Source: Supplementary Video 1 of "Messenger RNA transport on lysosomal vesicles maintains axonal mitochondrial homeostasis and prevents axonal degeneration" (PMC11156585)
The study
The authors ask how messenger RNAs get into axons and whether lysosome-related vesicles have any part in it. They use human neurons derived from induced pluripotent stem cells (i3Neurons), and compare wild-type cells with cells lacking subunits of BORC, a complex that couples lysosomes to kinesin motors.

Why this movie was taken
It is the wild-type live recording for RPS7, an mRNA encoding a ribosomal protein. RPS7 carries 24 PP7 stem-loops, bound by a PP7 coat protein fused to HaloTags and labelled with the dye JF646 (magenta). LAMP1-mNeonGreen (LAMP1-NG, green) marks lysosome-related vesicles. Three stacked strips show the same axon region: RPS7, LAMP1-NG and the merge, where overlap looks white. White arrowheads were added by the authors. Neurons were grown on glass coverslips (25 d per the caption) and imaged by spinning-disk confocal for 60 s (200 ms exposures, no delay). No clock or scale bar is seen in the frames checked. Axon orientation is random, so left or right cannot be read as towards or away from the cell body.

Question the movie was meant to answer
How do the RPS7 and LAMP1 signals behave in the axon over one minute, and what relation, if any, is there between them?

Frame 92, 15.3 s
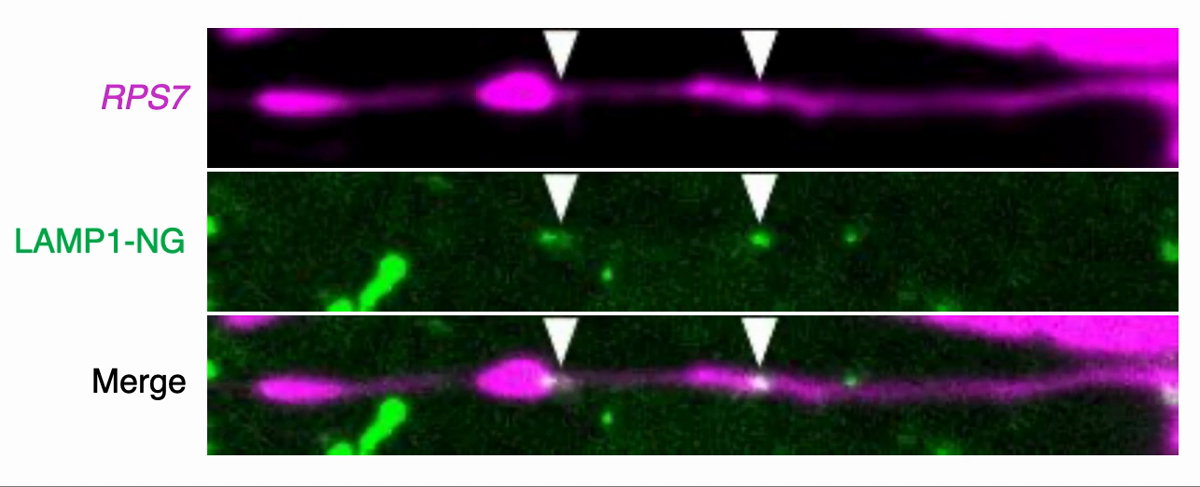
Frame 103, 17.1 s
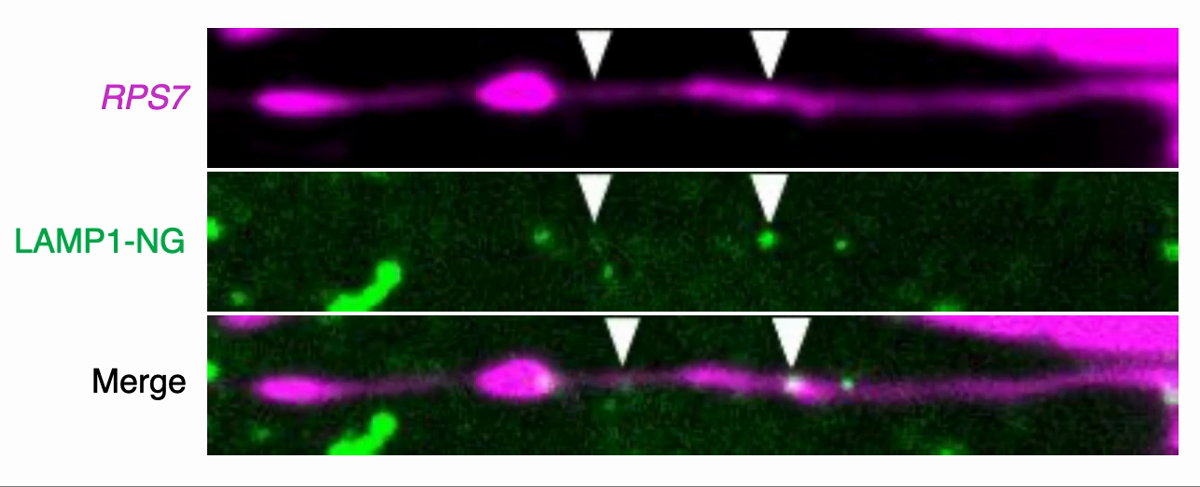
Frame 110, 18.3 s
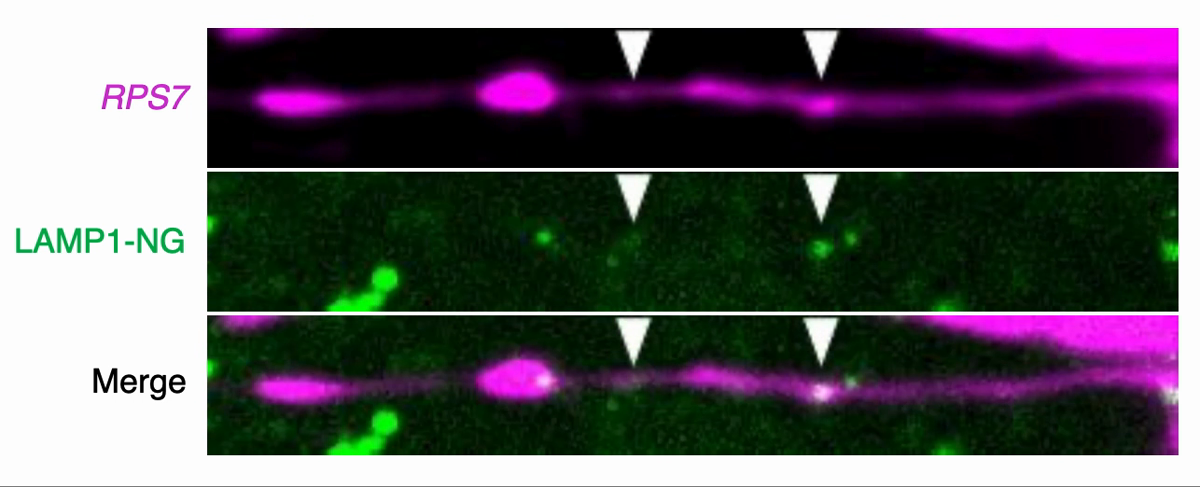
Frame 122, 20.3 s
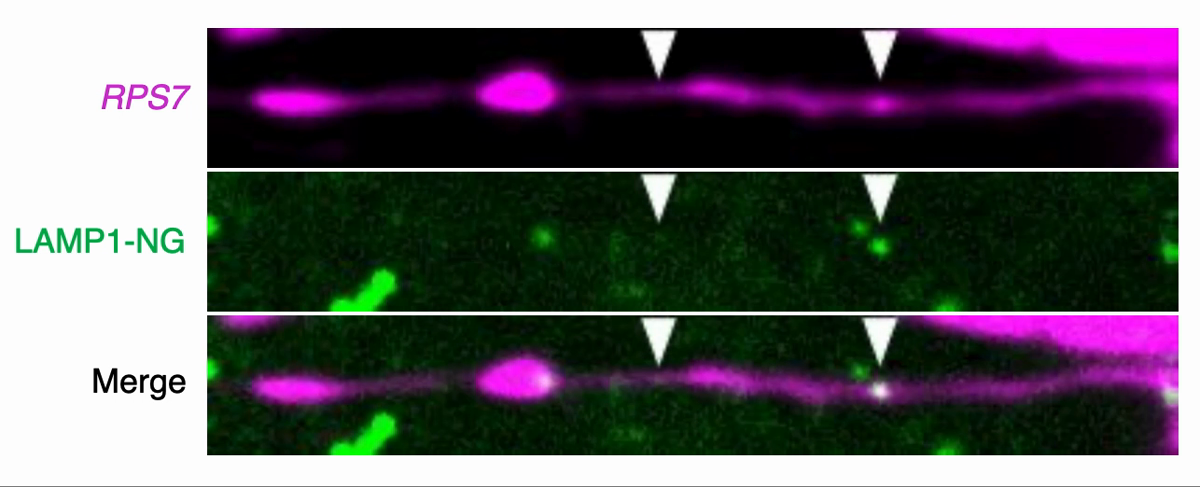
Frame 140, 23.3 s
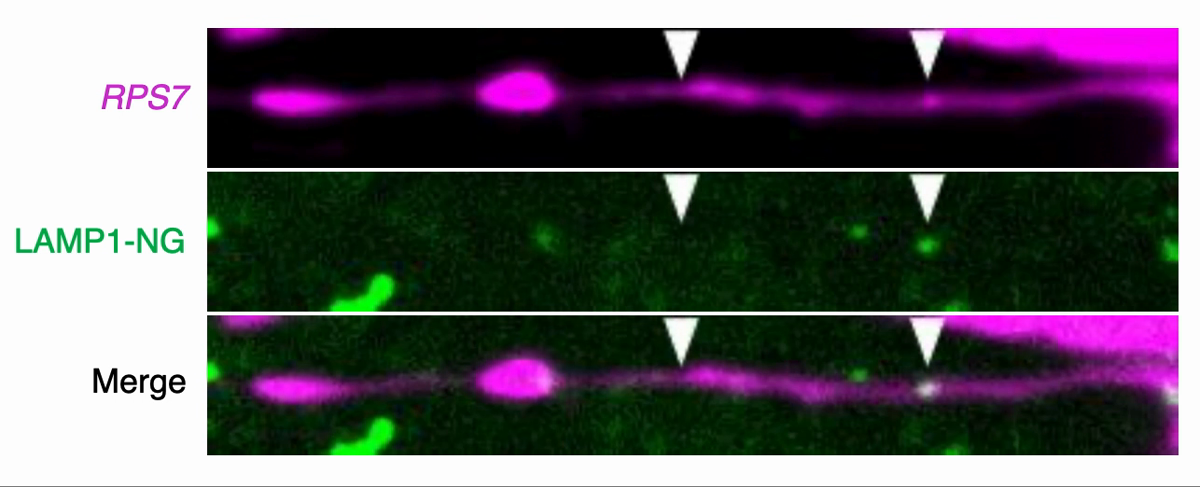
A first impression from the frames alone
Two LAMP1–RPS7 vesicles slow or stop at the same places, including one with no swelling. Seen: the second vesicle slows just past the main RPS7 pool at about 15–16 s, and the third waits there at about 35–41 s. The second is at the bend at about 18 s, and the third slows there at about 44–46 s. Most telling, the second creeps at about 25–29 s on plain thin shaft, running faster before and after. The third stops within roughly one vesicle width of that point from about 54 to 60 s. The notes treat these as separate motor pauses. Established: microtubule ends, mitochondria, ER contacts and presynaptic sites can hold up organelles. Inference: fixed local features may set where mRNA-bearing vesicles halt, and so where RPS7 could be offloaded or translated. Two vesicles and about one new image per second make chance a real alternative.

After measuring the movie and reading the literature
One shared slow spot, possibly chance
Of three places where two RNA-carrying vesicles were said to slow or stop, both clearly do so at only one, and with just two vesicles this single match cannot be told apart from chance.

Vesicles in axons run, creep and stop. The first reader proposed that two LAMP1 vesicles carrying RPS7 halt at the same three places, so that local features decide where mRNA is held. What came out against this, or could not be run: only one of the three sites is clearly shared, a second movie shares none of two long halts, and no structural label or translation reporter exists here.

I rebuilt the kymograph. The file has 359 frames but 61 distinct images, about one per second. The LAMP1 and RPS7 traces agree closely, and the images keep changing during the pauses, so these are not frozen frames.

Past the elongated swelling, the third vesicle waits about 6 s while the second shows one short step. At the bend the third slows but the second crosses at 26-29 px/s. On the thin shaft the claim holds: the second vesicle drops from 18 to 7 px/s between x=764 and 792, then speeds up to 26 px/s, and the third stops at 772-779, still waiting when the movie ends. The axon is not wider there and both spots stay bright.

Is that more than chance? The site alone gives p about 0.06, and it was picked after looking. The second vesicle's slow zones cover 29% of its path. The dwell profiles of the two vesicles are unrelated overall (r=0.04, p=0.48), but a simulation shows this test would notice a single shared site in only 8-9% of trials, so it neither supports nor refutes this one. The two vesicles also tend to slow at the same times (r=0.61, p=0.056), which hints at a cause shared in time, though the two events at this site are 25 s apart.

In the RPS27A movie a vesicle runs through two points where others sit; parallel microtubules could allow that. No RPS7 is seen left at the site.

The paper plots these pauses in Fig. 4b but the passages searched do not discuss them. Fixed pause points with many run-throughs are described at microtubule ends (PMC7873188), and late endosomes pausing on mitochondria are known (PMC6333918).

My reading: one real coincidence whose cause is untested. Chance is most likely (about 60%), a local obstacle possible (about 30%). Many more vesicles along one axon, with microtubule ends and mitochondria labelled, would settle it.

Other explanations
(1) A fixed local obstacle at x about 776 (microtubule end, stationary mitochondrion, actin or ER contact): about 30%. For: creep and stop overlap within about 1 um, on plain shaft, without dimming. Against: n=2, p about 0.06 uncorrected, V3's stop cut off by the movie's end, no LAMP1 mark there (21.5 before, 21.2 after). Run-throughs in Video 2 do not exclude it, since vesicles may use parallel microtubules.
(2) A cause shared in time, not place, slowing vesicles together: about 5%. For: V2 and V3 speeds correlate, r=0.61, p=0.056; both are stopped in updates 37-40 about 375 px apart. It might explain V2's creep at updates 26-30, when V3 is also slow, but not V3's stop 25 s later. A frozen recording is not the reason: images change normally.
(3) Projection or focus artefact: about 3% at x about 776; a serious rival at x about 418-438, where signals fall several-fold.
(4) mRNA left behind at the site: about 2%. RPS7 at 765-795 is 103 before and 96 after V2. V2's punctum reads 106-117 in the slow zone and 85-101 after, but background and motion blur change too, so small or slow release is not excluded.

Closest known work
NEAREST: PMC7873188 (opened, passages): synaptic vesicle precursors in C. elegans axons pause repeatedly at fixed locations identified as microtubule ends, with most vesicles traversing a given site (summed pause probability 0.24 for retrograde). Same: fixed axonal pause points with run-throughs. Differs: cargo, organism, hundreds of events. What would be left as new is only this cargo (LAMP1 vesicles with RPS7) in a human axon, at one site seen with 2 vesicles.
PMC6333918 (opened, passages): late endosomes pause on mitochondria, the abstract says RNA-bearing ones often do, and mRNAs are translated on Rab7a endosomes. Differs: retinal axons, mitochondria labelled; not two successive vesicles at one unmarked point.
PMC5563073 (opened, passages): RNA granules dock where branches emerge and stop on mitochondria. Differs: no LAMP1 vesicle, no branch seen here.
PMC6890474 (opened, passages): mRNA and lysosomes move together or stay nearly still together. Differs: no shared sites in the passages read.
PMC6669925 (not opened; abstract opening): F-actin patches position lysosomes, in dendrites.

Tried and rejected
Whole-path pause sharing: not significant, but blind to a single shared site (power 8-9%), so it is no longer used as evidence for chance there. Swelling exit: one short V2 step, p=0.26. Bend: V2 fast, p=0.82. Shared slowing at x about 418-438: found, but too dim to trust. Frozen recording: rejected. Synchronous slowing: suggestive, p=0.056, not rejected. RPS7 deposit: none seen. Resident LAMP1 spot at x about 776: none seen. The first Video 2 kymograph used a wrong crop and was redone.

